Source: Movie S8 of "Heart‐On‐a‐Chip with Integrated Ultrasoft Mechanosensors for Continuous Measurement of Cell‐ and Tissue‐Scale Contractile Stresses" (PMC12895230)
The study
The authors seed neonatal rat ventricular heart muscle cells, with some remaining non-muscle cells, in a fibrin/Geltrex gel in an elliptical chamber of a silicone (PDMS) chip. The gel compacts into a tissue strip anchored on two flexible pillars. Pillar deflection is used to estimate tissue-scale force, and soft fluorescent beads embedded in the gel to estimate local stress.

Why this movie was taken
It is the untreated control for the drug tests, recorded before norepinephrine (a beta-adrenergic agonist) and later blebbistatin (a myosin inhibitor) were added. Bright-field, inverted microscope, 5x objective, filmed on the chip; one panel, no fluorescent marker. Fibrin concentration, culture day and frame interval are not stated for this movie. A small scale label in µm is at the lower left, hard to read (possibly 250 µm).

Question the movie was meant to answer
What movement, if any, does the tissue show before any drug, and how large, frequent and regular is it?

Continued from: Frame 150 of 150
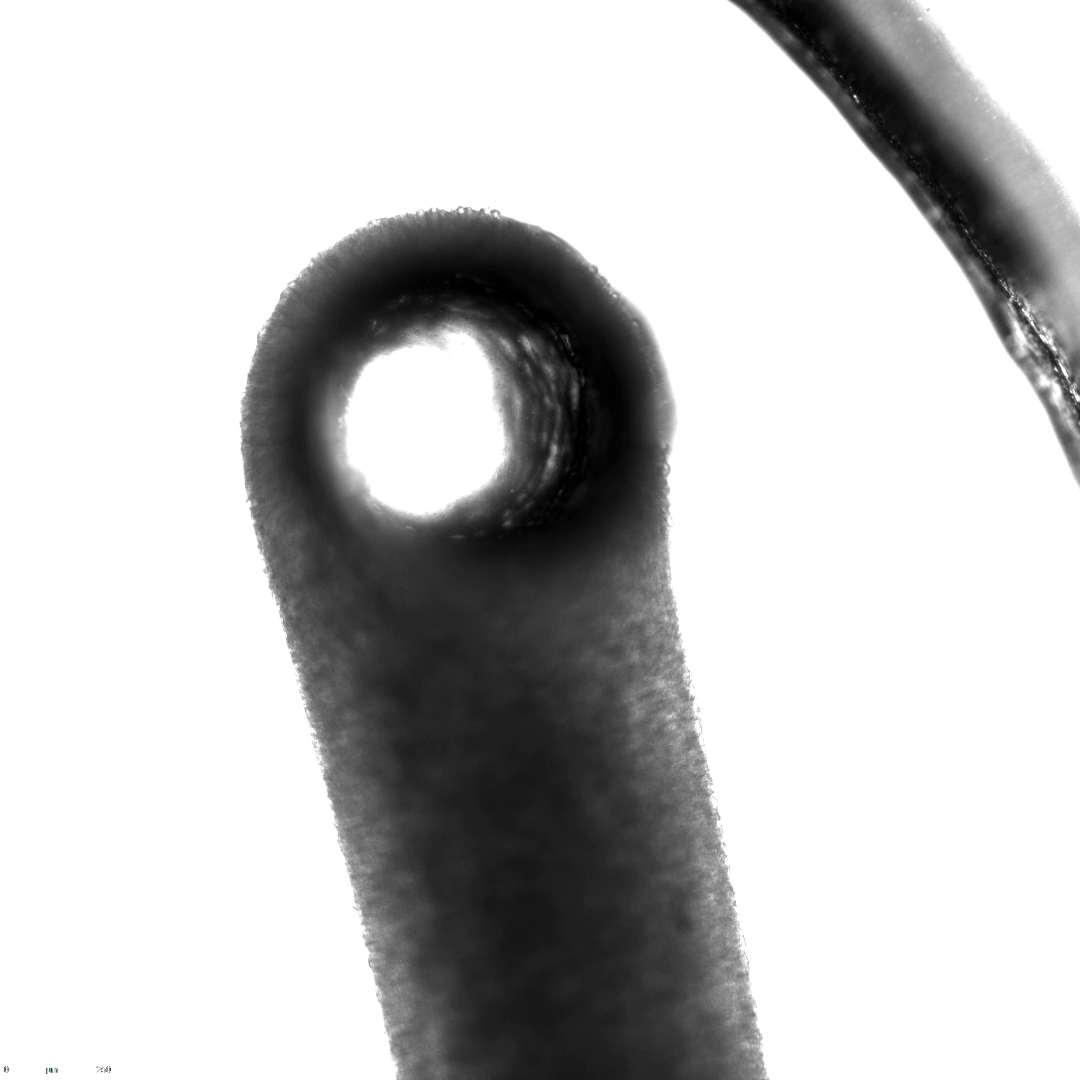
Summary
Neonatal rat heart muscle cells have compacted their gel into a strip wrapped around a flexible pillar. This pillar end gives brief, separate twitches with long rests between them. The pillar opening is drawn toward the strip's out-of-view end near frames 1–3, 26–29, 71–74 and 124–125, then recoils near frames 5–6, 30–33, 75–78 and 128–130. The chamber wall stays still, so tissue force, not stage drift, moves the anchor. At each onset the muscle beside this pillar shortens first: the loop moves inward while the visible far strip slides toward the pillar, then reverses as the rest of the strip pulls. The strip widens by about 1–1.5% near the pillar at each peak. In cardiac muscle generally, excitation releases calcium, which lets myosin pull on actin; calcium removal and elastic recoil then restore length. Between beats the opening returns to one baseline, seen in frames 25, 70, 123 and 150, after a faint tail of a few percent of the twitch that fades over about ten frames. Resting tension, probably from matrix and non-muscle cells, therefore appears steady. Twitches vary little while their timing varies widely, suggesting a steady contractile machinery with an inconsistent trigger.

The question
Partly answered. The untreated tissue does beat: four visible twitches in 150 frames. Each moves the opening by 3.4–3.6% of its width, roughly 14 µm if the scale label reads 250 µm, and keeps the pillar clearly displaced for about five to seven frames. Onsets fall at or just before frame 1, then at 26, 71 and 124, so intervals are roughly 25, 45 and 53 frames and the rhythm is irregular. Frames 29 or 126 (contracted) and 25, 123 or 150 (rest) show the movement best; frames 71 and 124 show the onset. Frame 1 is already partly contracted, like frame 124, so the first interval is uncertain by about a frame. Every fifth frame repeats the one before, so only about 120 images are distinct, and brief phases are sampled more coarsely than the frame count suggests. Without a frame interval there is no rate in beats per minute, and without pillar stiffness and height there is no force. In the paper's norepinephrine movie the beats come every 25–34 frames and move the opening about three times as far on a similar scale label, but that view and probably that tissue differ.

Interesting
First, the contraction runs in the same order in all four beats. The pillar end shortens first and also relaxes first, while the far visible strip peaks about a frame later. This could mean that the trigger lies near this pillar or reaches it early, or that stiffness and twitch speed differ along the strip. Confidence is high for the order, moderate for the cause. Voltage or calcium imaging of the whole strip, with both pillars in view and pacing from either end, would separate these.

Second, the pauses lengthen, and the later two are about twice the first. This could mean pacemaker slowing, chance variation, or a jittery source that sometimes fails to excite the tissue. Other rat engineered heart tissues, kept in low epinephrine, beat in bursts separated by long silent periods [PMC4160570], and variable beat intervals are known in cultured neonatal rat ventricular cells [PMC9541716]. Confidence is high for irregularity, low for cause. Longer recordings at controlled temperature would help. Longer rests also bring no visibly stronger twitch, although rest often strengthens rat ventricular beats; immature sarcoplasmic reticulum or already full stores could explain this, and paced rest protocols with faster imaging would test it.

Third, the opening sits off-centre across the strip even at rest, beside a bulge in the loop. A leaning pillar seen partly from the side is the likeliest reading, because the pillar in the norepinephrine movie plainly leans and protrudes on that side; uneven tissue wrapping or viewing angle could add to it. Confidence is high for the asymmetry, low to moderate for its meaning. Confocal sections, bead stresses on both sides, and imaging the pillar after removing the tissue would distinguish these.

